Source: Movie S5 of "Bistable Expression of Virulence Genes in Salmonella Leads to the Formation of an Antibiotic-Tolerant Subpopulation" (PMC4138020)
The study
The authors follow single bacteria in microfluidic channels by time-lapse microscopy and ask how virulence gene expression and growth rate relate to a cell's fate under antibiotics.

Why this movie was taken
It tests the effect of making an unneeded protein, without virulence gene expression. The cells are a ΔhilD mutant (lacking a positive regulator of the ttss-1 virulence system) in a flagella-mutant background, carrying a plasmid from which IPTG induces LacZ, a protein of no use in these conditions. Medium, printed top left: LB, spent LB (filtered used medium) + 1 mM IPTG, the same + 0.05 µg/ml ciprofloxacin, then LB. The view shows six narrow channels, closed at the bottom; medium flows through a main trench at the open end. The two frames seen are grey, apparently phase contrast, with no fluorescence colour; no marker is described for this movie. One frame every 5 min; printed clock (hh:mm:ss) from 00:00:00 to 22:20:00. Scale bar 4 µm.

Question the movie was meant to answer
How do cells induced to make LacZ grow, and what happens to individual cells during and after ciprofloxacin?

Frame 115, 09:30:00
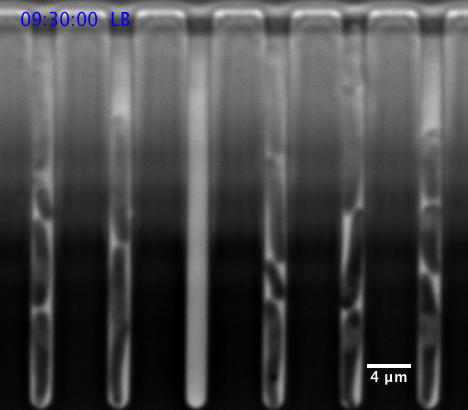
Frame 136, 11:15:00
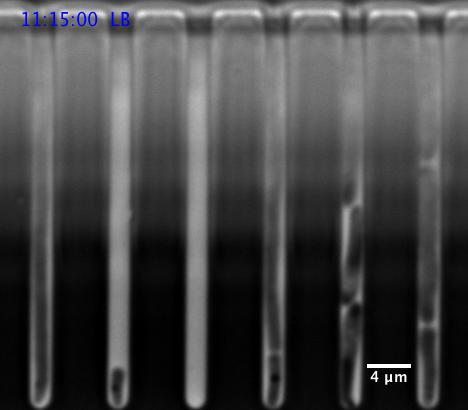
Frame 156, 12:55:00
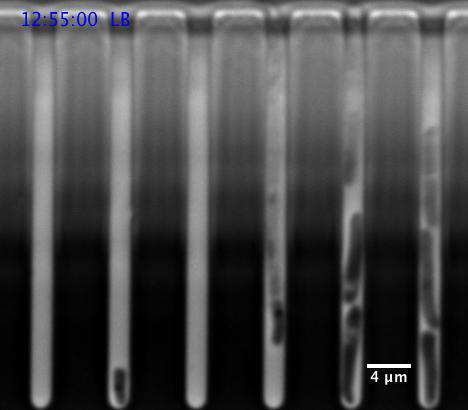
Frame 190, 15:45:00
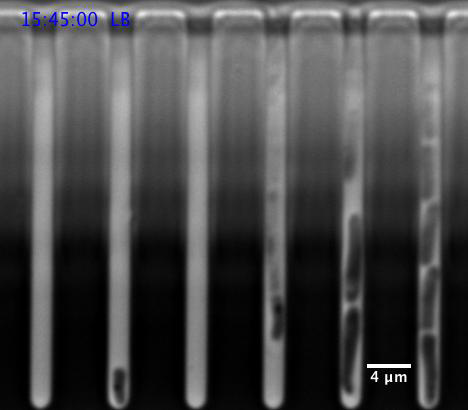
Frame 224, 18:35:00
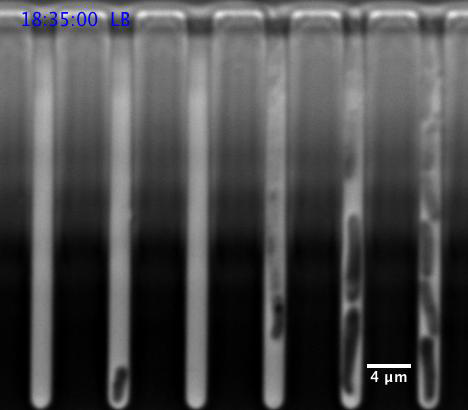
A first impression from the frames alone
Post-drug filaments bud off a short, granule-bearing cell at the old pole that never grows. Seen: a compact dark granule sits near the blind pole of two elongating cells by 09:30. Each filament then places a septum very close to that pole (by 10:20 and 11:00), producing cells of about 3.5 µm that contain the granule and do not grow for more than 11 h. Established: in E. coli, protein aggregates accumulate at old poles, and filaments recovering from DNA damage can divide near their ends. Inference: this may remove aggregated protein, produce a DNA-free or broken-chromosome compartment, or both. Two independent filaments did it with the same geometry, but neither main filament body is seen to benefit: one disappears and the other lyses.

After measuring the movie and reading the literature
Two recovering filaments cut off granule-bearing, non-growing cells
After an antibiotic was washed out, two of five closed-end Salmonella cells in one movie grew into filaments, each of which cut off a short end cell that held a dark granule and never grew; why these cells stopped growing was not tested.

What cannot be answered comes first: this movie has no marker for DNA or for damaged protein, and no film of the same strain without IPTG was available. The cause of the arrest is therefore untested.

What is seen is sound but rare. Of five blind-end cells, four regrew after ciprofloxacin was washed out, and two of these cut off a short end cell. In channel 2 the septum is visible at frame 124 and leaves a cell of about 3.4 um; in channel 4 it is visible at frame 132 and leaves about 4.5 um, later about 3.5 um. Both end cells contain a dark granule seen before the septum, and neither grows to the end of the film. The automatic length of the channel 2 cell creeps up to about 4 um, which I attribute to the cell sliding off the end wall. The channel 4 granule lies 2 um or more from the tip. Both filament bodies are lost.

Channel 6 is a partial comparison. Its blind-end daughter of about 7 um also fails to grow, for about 11.5 h, while its sister founds the only lineage still dividing. I see no granule in it, but the granule score overlaps that of channel 2 before its septum, and the septum lies near the middle of the parent. Channel 1 shows a granule-like spot without a pole septum, but it is lost soon after.

The other movies do not repeat the event (0 of 4). All four recovering filaments that I viewed closely there gave a growing inner-end daughter, one of them cut off near the blind end. Pooled, two of two daughters with a granule arrested, against one of five without one seen. That leans towards a link between granule and arrest and counts against my preferred reading, but strain, dose, inducer and position differ between the groups.

My best explanation, at a little under even odds, is uneven division of DNA-damaged filaments, with the end cell receiving a faulty chromosome and an old-pole aggregate being carried along. Disposal of aggregates, arrest caused by the aggregate, and death of the end compartment all remain open.

The paper plots only growth rate against survival for this experiment (Figure S8; text passages). The nearest paper opened reports DNA-free tip buds holding misfolded protein in E. coli filaments under ciprofloxacin (PMC10410211). What is left as new is the species, the period after drug removal, and the long lack of growth of two end cells: a new case of a known kind.

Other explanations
1. Aggregate disposal by a tip division. For: 2 of 2 short end cells carry the granule; published E. coli precedent. Against: neither of the 2 filament bodies survives in view, and the surviving lineage (1 of 1, channel 6) shed no visible granule. About 0.2.
2. The aggregate causes the arrest. For: 2 of 2 with a granule arrested, 1 of 5 without. Against: channel 6 arrested with none seen. Lineages with dark polar spots later kept dividing (channel 6 frames 245-269; S4 channel 8), but these are ordinary dividing cells, not filament end cells, so the test is weak. About 0.2.
3. The end cells are already dead compartments. For: channel 4 end cell shrinks as its sister fragments; no growth. Against: both stay phase dark for about 11 h, which does not prove life. About 0.15.
4. Imaging artefact: practically excluded.

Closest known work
Nearest opened: PMC10410211. E. coli filaments in ciprofloxacin bud membrane-enclosed structures from their tips that often hold IbpA-YFP aggregates and never HU-mCherry, described as asymmetric tip divisions. Same: drug, filament, end division, aggregate-like body in the end cell. Left as new: Salmonella overproducing LacZ, after washout, and the lack of growth of 2 end cells followed for about 11 h; that paper says dynamics after treatment removal remain to be quantified. It has markers, this movie has none.
Not opened, listing or citation only: PMC9839882 (filamentation and asymmetric division under ciprofloxacin); PMC11578582 and PMC12802146 (aggregate inheritance); Cayron et al. 2023 (title in the reference list of PMC10410211), which may already report similar recovery divisions. PMC4291622 (Bos et al. 2015) could not be opened.

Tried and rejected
My first draft treated channel 6 as a third tip division; its septum is near mid-length, so that is withdrawn. The claim that granule, septum and arrest are independent is withdrawn: the counts (2 of 2 against 1 of 5) lean towards a link. The granule score is unreliable before frame 109 and does not separate channel 2 before its septum from channel 6; first appearance is not dated. Automatic length failed for the channel 4 end cell and drifts upward for channel 2. S2 channel 1 and the static S4 cells looked like repeats but were not cut from filaments. No statistics with so few events.

